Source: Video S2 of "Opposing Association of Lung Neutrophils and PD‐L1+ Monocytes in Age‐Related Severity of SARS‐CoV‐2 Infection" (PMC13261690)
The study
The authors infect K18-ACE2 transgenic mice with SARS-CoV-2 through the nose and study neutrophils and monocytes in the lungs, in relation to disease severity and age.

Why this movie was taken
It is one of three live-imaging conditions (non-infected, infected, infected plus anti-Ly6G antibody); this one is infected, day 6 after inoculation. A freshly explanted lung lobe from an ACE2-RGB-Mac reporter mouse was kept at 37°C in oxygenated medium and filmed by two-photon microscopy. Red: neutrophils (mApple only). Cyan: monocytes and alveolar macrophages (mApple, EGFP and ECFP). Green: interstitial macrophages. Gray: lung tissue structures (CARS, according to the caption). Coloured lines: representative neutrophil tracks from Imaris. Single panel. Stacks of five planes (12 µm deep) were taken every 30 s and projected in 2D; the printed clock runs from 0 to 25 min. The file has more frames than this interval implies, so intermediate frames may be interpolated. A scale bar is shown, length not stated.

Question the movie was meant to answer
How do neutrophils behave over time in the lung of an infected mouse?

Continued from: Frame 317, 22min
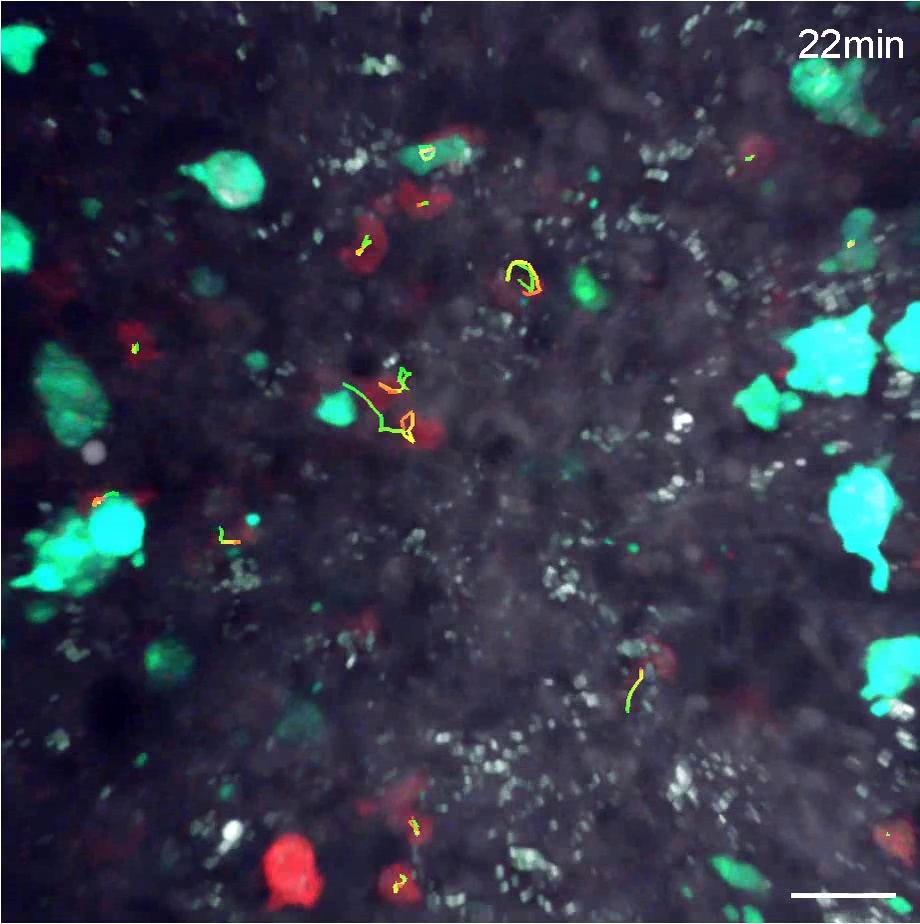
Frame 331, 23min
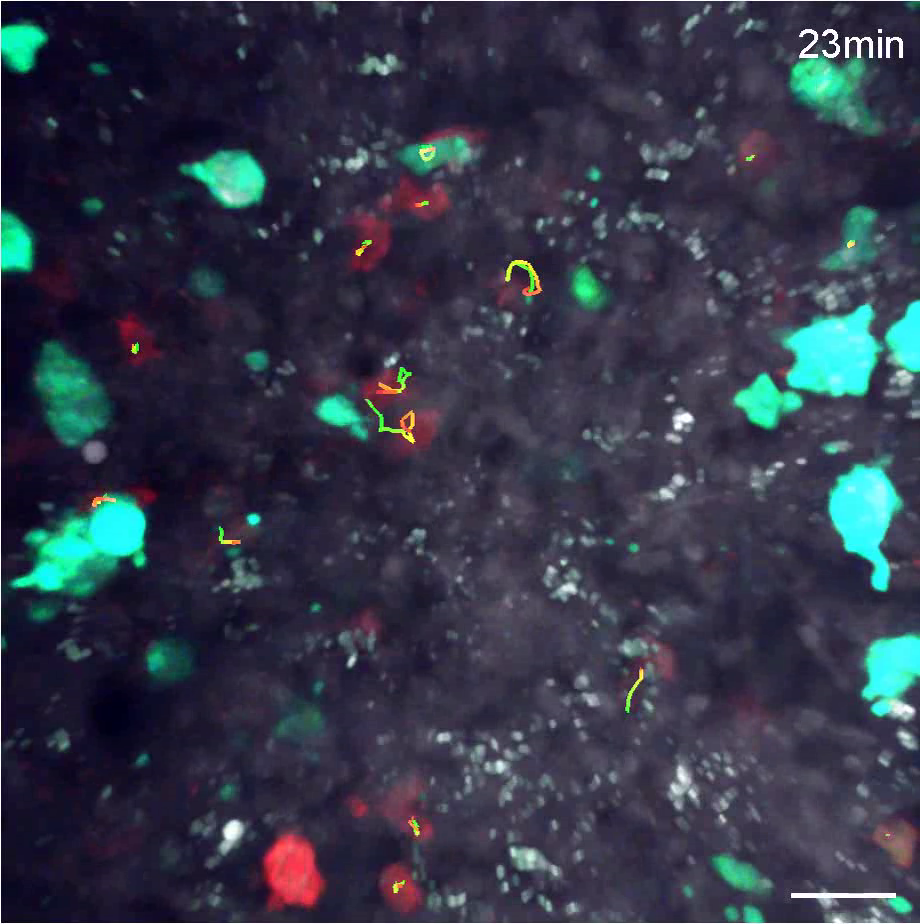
The monocyte-signature cell now reaches toward the middle neutrophils, its body barely moving. A small lobe forms on the side facing the lower neutrophil within the first half minute, then lengthens into a tapered process that stops short of contact. I saw no sign of pursuit a minute ago; this extension makes some response to the neutrophils more plausible, but the cell has already tried and withdrawn a process pointing away, so undirected probing fits as well.

The lower neutrophil loses its rounded shape and spreads back over its looped track, so its move outward has stalled. Its partner stays separate, and no newcomer joins.

The formerly forked neutrophil broadens from its crescent in place, and the isolated one narrows into an upright lobe. In the loose line near the lower edge, one neutrophil's side extension resolves into a small separate-looking body, perhaps a process tip joined by a thin neck, or a fragment. The neutrophil on the rounded macrophage keeps its contact along the rim.

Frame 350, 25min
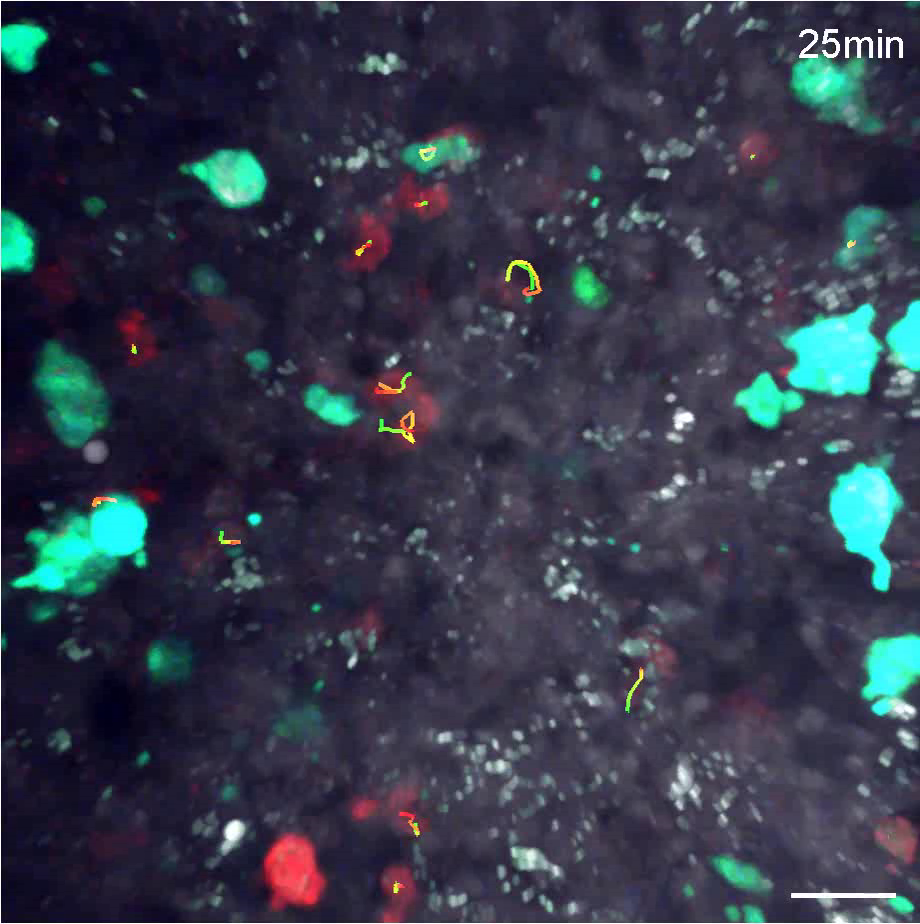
The monocyte-signature cell abandons its reach toward the middle neutrophils. Over the first half minute its tapered process gives way to two short corners on the side facing them. It then draws both in and becomes a smooth, oblong body with a lobe on the far side. That favours the undirected probing I had kept open over pursuit.

The lower middle neutrophil spreads back up toward its partner, and their dim signals merge again without a newcomer, a fourth joining that the movie leaves unresolved. In the loose line near the lower edge, the small body enlarges while the neutrophil beside it shrinks and its track turns that way. This suits a cell shifting its mass into a process better than a fragment. The neutrophil below it narrows and extends downward, and the isolated one stays upright in place.

The movie closes with motile neutrophils searching small territories, some stationary, and no swarm. This explant alone cannot show how much infection, confinement or absent blood flow shapes that behaviour.

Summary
Neutrophils crawl by pushing an actin-rich front and contracting the rear, and in damaged tissue they can switch from exploratory patrolling to swarms organised by LTB4 [PMC7372224]. In this infected lung at day 6 they mainly searched small territories. From 1 min some crawled while others only reshaped. The middle pair overlapped at about 2–4 min, met again at 11–13 min, joined for longer at about 17–21 min, parted, and had merged again by the end. No encounter clearly recruited more neutrophils: the neutrophil area around the pair did not grow and ended about a fifth lower than at the start. The neutrophil near the interstitial macrophage approached it at about 13 and 19 min, retreated both times, then dimmed. In the lower part of the tissue, a neutrophil that had stayed put faded between 15 and 16.5 min as one appeared beside nearby CARS-bright granules. If this is one cell, as its track assumes, arrest can be temporary.

The kymograph shows monocyte signal rising faintly from roughly 13.5 min and sharply at about 15 min, where neutrophil signal had passed minutes earlier. It persisted to the end. Large macrophages and the bright compact neutrophil stayed settled. With no blood flow, cell motility, including movement in depth, rather than circulation probably drove these changes.

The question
The neutrophils behaved as mixed, mostly local searchers: some crawled with frequent reversals, some remodelled in place, and at least one hardly moved. They touched each other and macrophages, but formed no growing swarm. The 7, 13 and 19 min frames show the zigzagging and looping tracks, while 25 min shows neutrophils still dispersed.

The movie answers the descriptive question clearly for this patch over 25 min. Comparison adds a hint: over the first 5 min the longest drawn track here spans just under one scale bar, against about two in the non-infected lung and nearly two in the infected lung given anti-Ly6G. Shorter excursions may therefore go with infection. Reversals, a compact stationary neutrophil and settled macrophages also occur in the non-infected lung, so they are not signs of infection by themselves. Each condition is one thin volume with tracks chosen as representative, cells leave its depth or swap identity when they overlap, and the explant does not report circulating recruitment.

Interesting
1. Neutrophil signal borders the spindle-shaped monocyte-signature cell from about 4 min to the end, after the two were apart at 0 min. It outlasts the rounded-macrophage contact, which runs from about 9.5 min to the end. It could mean adhesion or signalling. Confidence: high for proximity, low for contact. Test with 3D imaging, membrane labels and integrin blockade.

2. A neutrophil lies by the rounded macrophage at 0 min, signal reaches the far end of the cluster by 2–3 min and again at 6–7 min, and a neutrophil is back on the rounded macrophage from 9.5 min, then crawls around its rim. The drawn track makes this one cell shuttling along a macrophage or septal surface, but the signal was nearly lost before the return. Confidence: moderate for the outward trip, low to moderate for the return. Test with photoconverted neutrophils and a vessel label.

3. A monocyte-signature cell near the middle pair vanishes by 1 min, and one occupies almost the same site from about 15 min. It may be one cell returning, or another following neutrophil cues. Confidence: low. Test with deeper stacks, photoconversion and chemokine-receptor blockade.

